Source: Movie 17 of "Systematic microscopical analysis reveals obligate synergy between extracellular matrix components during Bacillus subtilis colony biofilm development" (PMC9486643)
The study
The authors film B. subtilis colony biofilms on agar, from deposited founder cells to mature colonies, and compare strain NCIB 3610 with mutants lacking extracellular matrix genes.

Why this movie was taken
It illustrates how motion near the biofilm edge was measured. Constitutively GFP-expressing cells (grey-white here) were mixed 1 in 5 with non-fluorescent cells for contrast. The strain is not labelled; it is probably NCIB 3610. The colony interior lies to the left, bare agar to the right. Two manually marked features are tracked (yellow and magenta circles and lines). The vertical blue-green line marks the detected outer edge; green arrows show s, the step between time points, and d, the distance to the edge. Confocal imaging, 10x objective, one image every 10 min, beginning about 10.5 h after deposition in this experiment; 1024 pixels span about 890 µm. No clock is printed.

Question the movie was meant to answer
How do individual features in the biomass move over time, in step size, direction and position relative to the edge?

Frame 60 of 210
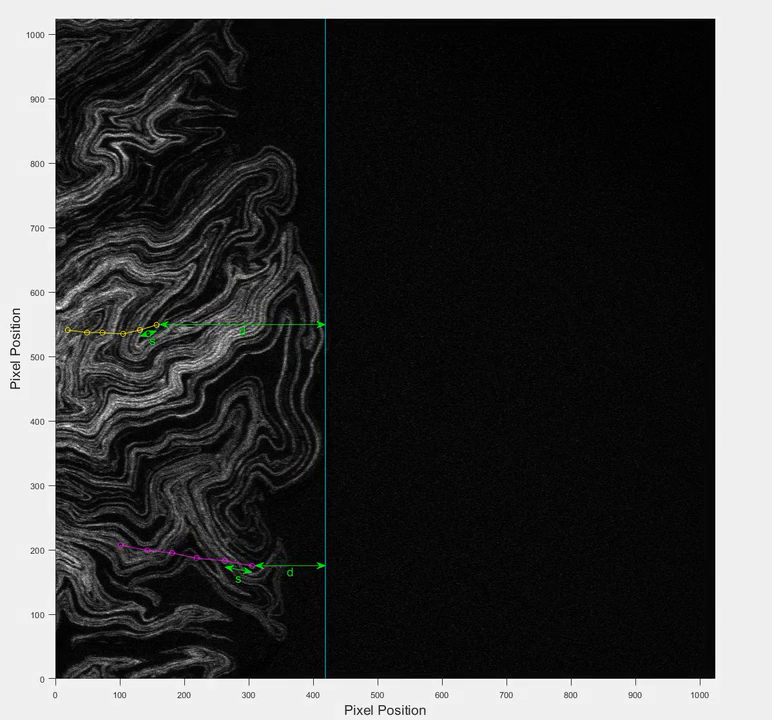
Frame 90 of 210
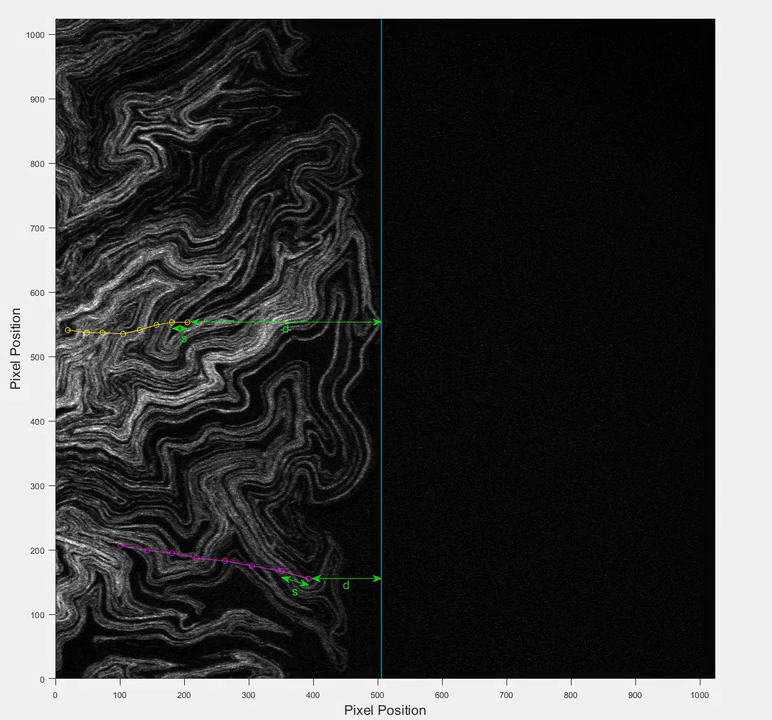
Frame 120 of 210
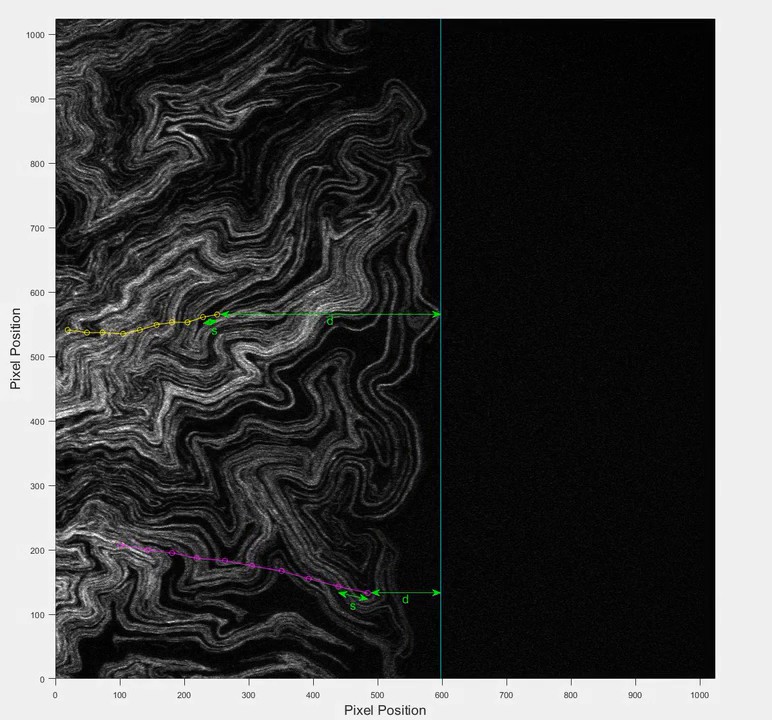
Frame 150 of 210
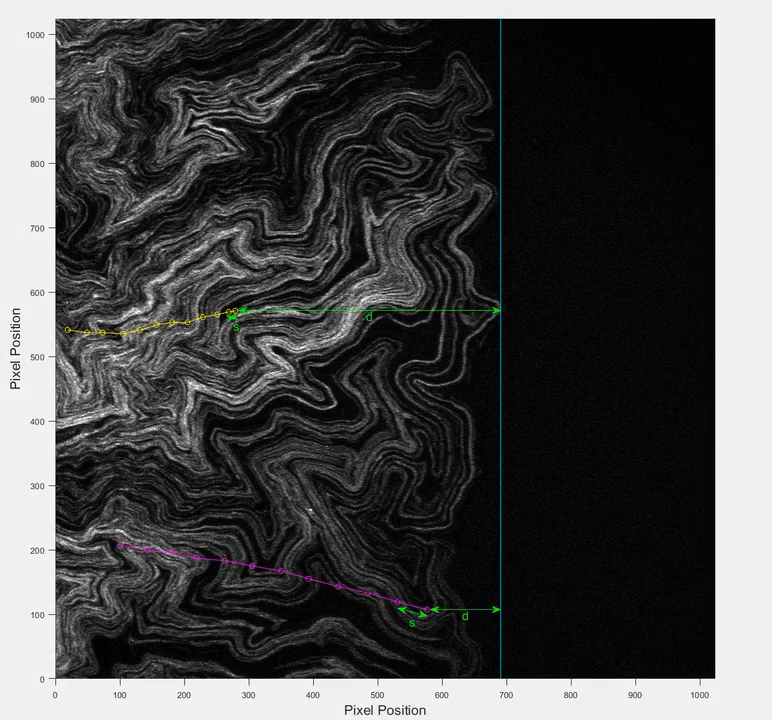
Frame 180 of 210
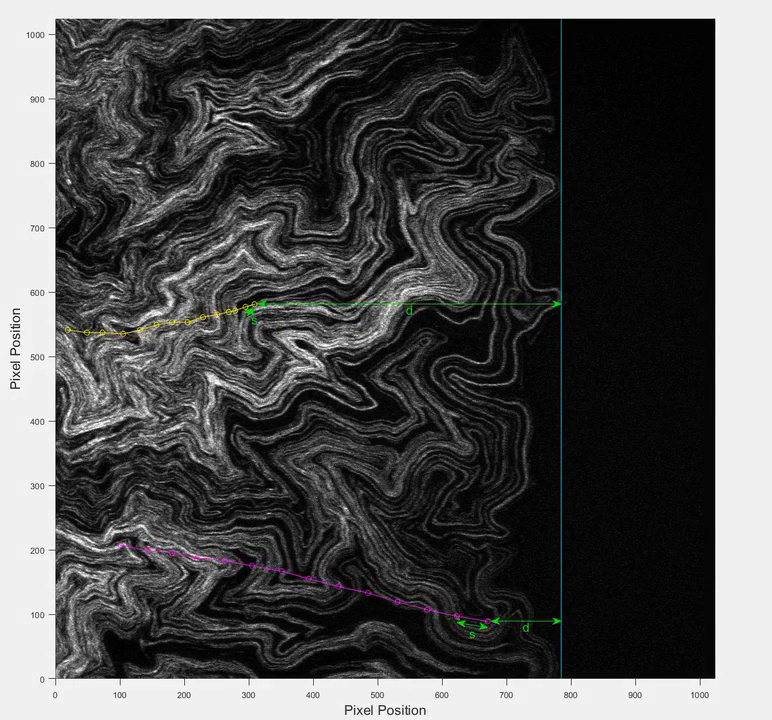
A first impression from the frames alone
Zigzags form although the sheet is being stretched outward, so folding may be how filaments that only lengthen widen the sheet. The belt extends outward by about 4-6% per step. Passive lines running outward should straighten under that stretch, yet these bundles go from gently wavy to tightly folded. Rod-shaped cells grow in length at nearly constant width (established). A single-layer chain must therefore lengthen at the rate the area grows, which is outward plus sideways stretch. The excess over outward stretch must become folds or go out of plane (inference). Folding would then be required by the geometry of growth as well as being a response to resistance, and path length becomes a growth gauge. Outward plus sideways stretch of roughly 6-10% per step implies an area doubling time of very roughly 70-115 min if points are 10 min apart.

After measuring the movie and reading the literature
Bacterial chains fold because they outgrow the stretch
Behind the rim of a spreading Bacillus colony, chains of cells lengthen faster than the layer is stretched outward, by roughly 10% against 4-7% every ten minutes in three of four movies, so they fold while being pulled outward; near the rim this lengthening about matches the new area, while further in the chain bundles also narrow.

What could not be tested comes first. No movie of non-chaining cells exists here and the images are projections, so I cannot show that chaining is the cause, nor where excess length goes in depth. One test came out against the idea: lengthening is not the same in all directions.

At the edge of this colony, rod-shaped cells grow end to end as chains. The first reader saw chains fold while the layer is drawn outward, and proposed that cells which only lengthen must fold to fill area. I followed the layer through 15 images and did the same in three other edge movies.

The observation holds in 4 of 4 movies. Chains lengthen more than the outward stretch, and more than lines merely carried by the average stretch, in 90 of 90 band-steps. In the main movie the figures are 8-10% against 5-6.5% per ten minutes. Strands lengthened faster than their ends separated in 1,653 of 1,672, with path over span rising from 1.05 to 1.38 in seven steps; 96-99% or more did so in the other movies.

The quantitative prediction holds in part. Near the rim of the main movie lengthening (10.4%) equals area growth (10.3%). Over four movies the two agree within about 1% in 25 of 30 steps; the second wild-type movie agrees in only 3 of 7. Behind 112 um lengthening exceeds area growth in 60 of 60 band-steps, so bundles narrow, but this 1-3% effect depends on smoothing. Packing and tilt out of plane cannot be separated.

Against the simple growth rule, outward-lying chains lengthen faster at the rim in three movies (12.2 against 8.5% in wild type mmc3), while sideways chains do so early in the main movie. The implied doubling time of 70 minutes is also longer than the 54 +- 11 minutes the authors counted, so path length is not a calibrated gauge.

Geometry alone does not require folding: straight chains could advance faster. Resistance probably limits them, as published for friction-driven buckling (PMC6533293). In epsH, inner chains lengthen 3.5% with outward stretch of 0.4% (9 of 9 steps), so excess length does not need that stretch. Beyond 112 um the sheet hardly widens sideways.

The source paper shows folded chains and tracks landmarks but, in what I read, never compares lengthening with area. Growth-driven folding is known. What remains new is the measured budget and its change with depth.

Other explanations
1. Passive lines rotated or sheared: rejected for the excess, 90 of 90 band-steps above passive and shuffled predictions.
2. Registration artefact (aperture problem, smoothing, starting guess): about 10% for the main effect. Known warps of passive chains gave no false excess. Cannot be excluded for across-chain values of 1-2%. Geodesic retracing agreed over 6 steps (median 1.01, IQR 0.95-1.09) but disagreed over 10 (0.83, 0.59-0.99), so the ten-step tortuosity of 1.63 may be too high; shortcuts between folds are one possible reason, not tested.
3. Area supplied by strands from other layers: not needed at the front; it should appear as widening, and front across-chain averages are -1.1 to +0.3. Not directly tested.
4. Growth plus resistance (friction buckling): complementary, about 75%; published for chaining B. subtilis (PMC6533293). In epsH at 196-308 um chains lengthen 3.5% with outward stretch 0.4% (9 of 9 steps), so excess length arises almost without outward stretch. Force was not measured.
5. Narrowing from closer packing, or from bundles tilting out of plane: cannot be separated here. The authors report aerial structures (Movie 16), so tilt is possible.
6. Non-uniform or direction-dependent growth, or cells aligned with fast flow: raised by the outward/sideways differences at the front; not excluded.

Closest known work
PMC6533293 (opened, passages): nearest. Chaining B. subtilis 168: a chain lengthening exponentially buckles locally through friction; large-scale folding makes defects. Same: lengthening causes folding. Differs: critical length and defects in 21 C colonies; no chain-length versus area and outward-stretch budget in the passages read.
PMC4403855 (opened, passages): filamentous loops push outward by cell division; phenomenological folding model. Same: growth and folding drive expansion. Differs: no such budget in the passages read.
PMC9486643 (source, opened): see above.
Not opened: PMC6180060, PMC13506060 (search listings). Honda 2015, 'Self-elongation with sequential folding of a filament of bacterial cells', seen only as a reference, may hold a related measurement.
Left as new: the measured budget behind a moving front, and its change from balanced to narrowing with depth.

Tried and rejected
Direction-independent lengthening: stated in my first draft from averages; rejected on step counts. Brightness as a thickness gauge: gain relative to front 0.02-0.05, SD 0.05-0.10, display scale changes between images; no answer. Ten-step geodesic retracing disagreed. First epsH average had front SD 4.6% with a poor starting guess; redone. A check gave no output and was rerun as a check. mmc9 and mmc13 proved to be initial-growth movies. Supplementary figures could not be displayed.

